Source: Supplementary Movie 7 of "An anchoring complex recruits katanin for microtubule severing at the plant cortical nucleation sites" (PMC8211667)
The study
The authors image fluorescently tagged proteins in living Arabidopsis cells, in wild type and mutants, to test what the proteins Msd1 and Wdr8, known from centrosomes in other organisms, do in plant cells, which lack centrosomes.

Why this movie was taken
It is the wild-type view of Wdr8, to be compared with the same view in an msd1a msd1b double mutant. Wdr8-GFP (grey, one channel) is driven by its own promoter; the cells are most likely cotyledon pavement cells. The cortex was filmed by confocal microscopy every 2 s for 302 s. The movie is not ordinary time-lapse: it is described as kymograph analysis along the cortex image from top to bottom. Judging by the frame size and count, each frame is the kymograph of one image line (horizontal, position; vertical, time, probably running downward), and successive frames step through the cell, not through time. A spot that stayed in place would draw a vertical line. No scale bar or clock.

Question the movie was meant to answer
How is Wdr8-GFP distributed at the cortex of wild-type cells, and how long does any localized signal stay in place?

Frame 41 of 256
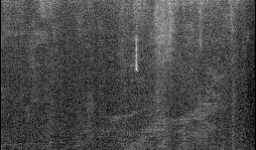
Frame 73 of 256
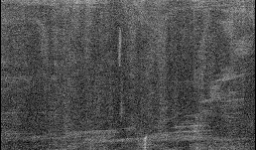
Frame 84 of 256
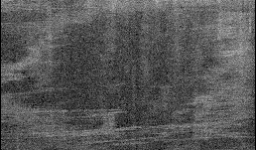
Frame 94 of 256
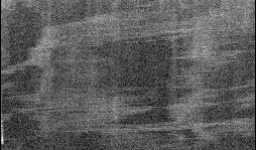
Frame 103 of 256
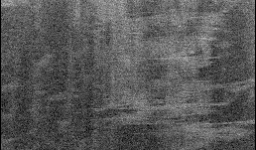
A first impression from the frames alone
Sites keep gaining Wdr8 until they lose it all at once: a load-then-release cycle. Seen: most complete traces brighten over tens of seconds and end within about 4 s near their brightest. At line 89 the signal more than doubles before loss; at line 115 a moderate phase of about 40 s precedes a marked rise. Simple binding equilibrium would give a plateau and gradual decay, and bleaching would give slow dimming. Other work reports that Msd1-Wdr8 recruits katanin, which frees daughter microtubules. Inference: accumulating Wdr8, or a partner that follows it, may reach a level that triggers severing, so one event removes the whole assembly. An alternative is a particle drifting into best focus and then detaching; line 181's late brightening was mostly drift.

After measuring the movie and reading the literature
Wdr8 builds up, then leaves all at once
In one plant cell, 18 of 21 cleanly recorded spots of the protein Wdr8 grew brighter (typically by about 30%) over tens of seconds and then vanished within about four seconds, but nothing measured suggests that reaching a set amount of Wdr8 triggers the loss.

The tests that would settle the cause could not be run: there is no z-stack, no katanin filmed with Wdr8, no katanin mutant carrying Wdr8-GFP, and no tubulin channel in Movie 7. What follows is therefore a sound description with an untested mechanism.

Wdr8 is half of the Msd1-Wdr8 complex, which sits where new microtubules start on older ones and is needed to bring in katanin, the enzyme that cuts daughters free. The first reader saw Wdr8 spots brighten and vanish, and proposed that a Wdr8 threshold triggers cutting.

Each frame is the kymograph of one image line, so the stack turns back into the two-dimensional series, and whole spots can be integrated. In 37 complete traces 31 end brighter than they began; in a strict set, 18 of 21, with a median gain of 29%. Gain is slower than loss in 20 of 21, and loss takes about two frames. Line 89 gains 2.7-fold, but that is exceptional. Seven of 21 do not exceed 1.2-fold, two step down, and the average eases in the last 10 s. Artificial constant spots put into the same movie do not reproduce the rise; artificial ramps are recovered.

Focus is the main worry. Spots do not sharpen as they brighten and losses are not synchronous, though spots share a small common fluctuation. All three complete sites in two other wild-type Wdr8 movies also rise, then fall within 4-10 s; an edge spot fading over about 8 s and a weak spot without a rise were not counted.

The link to microtubule release is thinner than expected. At one of three sites the daughter's base leaves within a few seconds of Wdr8. At the other two it stays put; a freed end that does not shrink would look the same. The authors describe release and nucleation-complex loss together, which makes release likely, not shown.

The threshold idea fares poorly. End levels vary as much as starting levels, loading rate does not predict lifetime, and one site waits about 46 s at its plateau. With 21 traces this is modest evidence.

The paper plots rise-then-drop for katanin, shows Wdr8 coming and going, and represents this movie by a time average that hides timing. I found no Wdr8 intensity curve there, nor in the passages read of a later review. Step versus ramp and any difference from Msd1a remain open. The result is a modest, unplotted kinetic feature of a known pathway.

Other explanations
1. Axial drift into focus, then detachment, about 25%. FOR: one plane; integrated confocal signal also rises near focus; small but positive shared fluctuation between spots (0.08 +/- 0.035); the line 25-26 pair starts and ends together. AGAINST: no narrowing, asynchronous losses, two more movies.

2. Wdr8 threshold triggers severing (the reader's inference), about 10%. FOR: katanin needs Wdr8 and peaks before detachment in the paper. AGAINST: end-level scatter, no rate-lifetime relation, 46 s plateau, 2/3 tubulin-labelled sites without visible detachment. Katanin itself untested.

3. A second discrete arrival instead of continuous loading: unresolved. Steps are chosen in 15/24 traces (two of them downward), but at about the measured noise correlation (0.45) steps are also chosen in 55% of simulated ramps and 46% of flat traces.

4. Flat plateau plus noise or tracking bias, under 3%: injected flat spots rise in only 16/48.

5. Bleaching, clipping or scaling, under 5%: bleaching acts the other way; the rise survives removal of clipped traces.

6. Loss by complete daughter shrinkage: the paper gives 32.5% of wild-type MZT1 losses, so probably some Movie 7 losses.

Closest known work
PMC8211667 (opened, source): same sites, same arrival and loss of Wdr8, and the same kind of rise-then-drop curve for katanin (Fig. 3e). Left as new: the Wdr8 intensity course itself, 18/21 rising, and no sign of a trigger level.

PMC10095862 (opened, keyword passages; katanin-targeting review): several katanin hexamers must accumulate before breakage, and Msd1-Wdr8 stabilises the site and then recruits katanin. Nothing on Wdr8 build-up in the passages read.

Not opened, openings only: PMC5253655 and PMC8997944 (animal Wdr8/SSX2IP at centrosomes), PMC3212562 (GCP2/GCP3 at plant cell edges).

Searches of open-access titles and abstracts found no Wdr8 loading kinetics.

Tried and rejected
- Release at every loss: tubulin falls at the base at 1 of 3 sites; no visible retreat at 2 of 3. My earlier claim of coincidence at two sites is withdrawn.
- Loss within 2-6 s in Movies 3 and 18: actually about 4-10 s.
- Msd1a as negative control: median 0.97 in 20 clean traces, 1.22 in a similarly filtered 20, bimodal 0.75-2.31 in 10 unclipped. Cannot be called different.
- msd1a msd1b Wdr8 and Msd1a in wdr8: no usable kinetics.
- Step versus ramp: not resolvable.
- Per-spot width is noisy, and its correlation with ramp size could not be computed.
- Lines 25-26 pair rising and ending together: unexplained.
- Katanin movies not opened (limit of five).

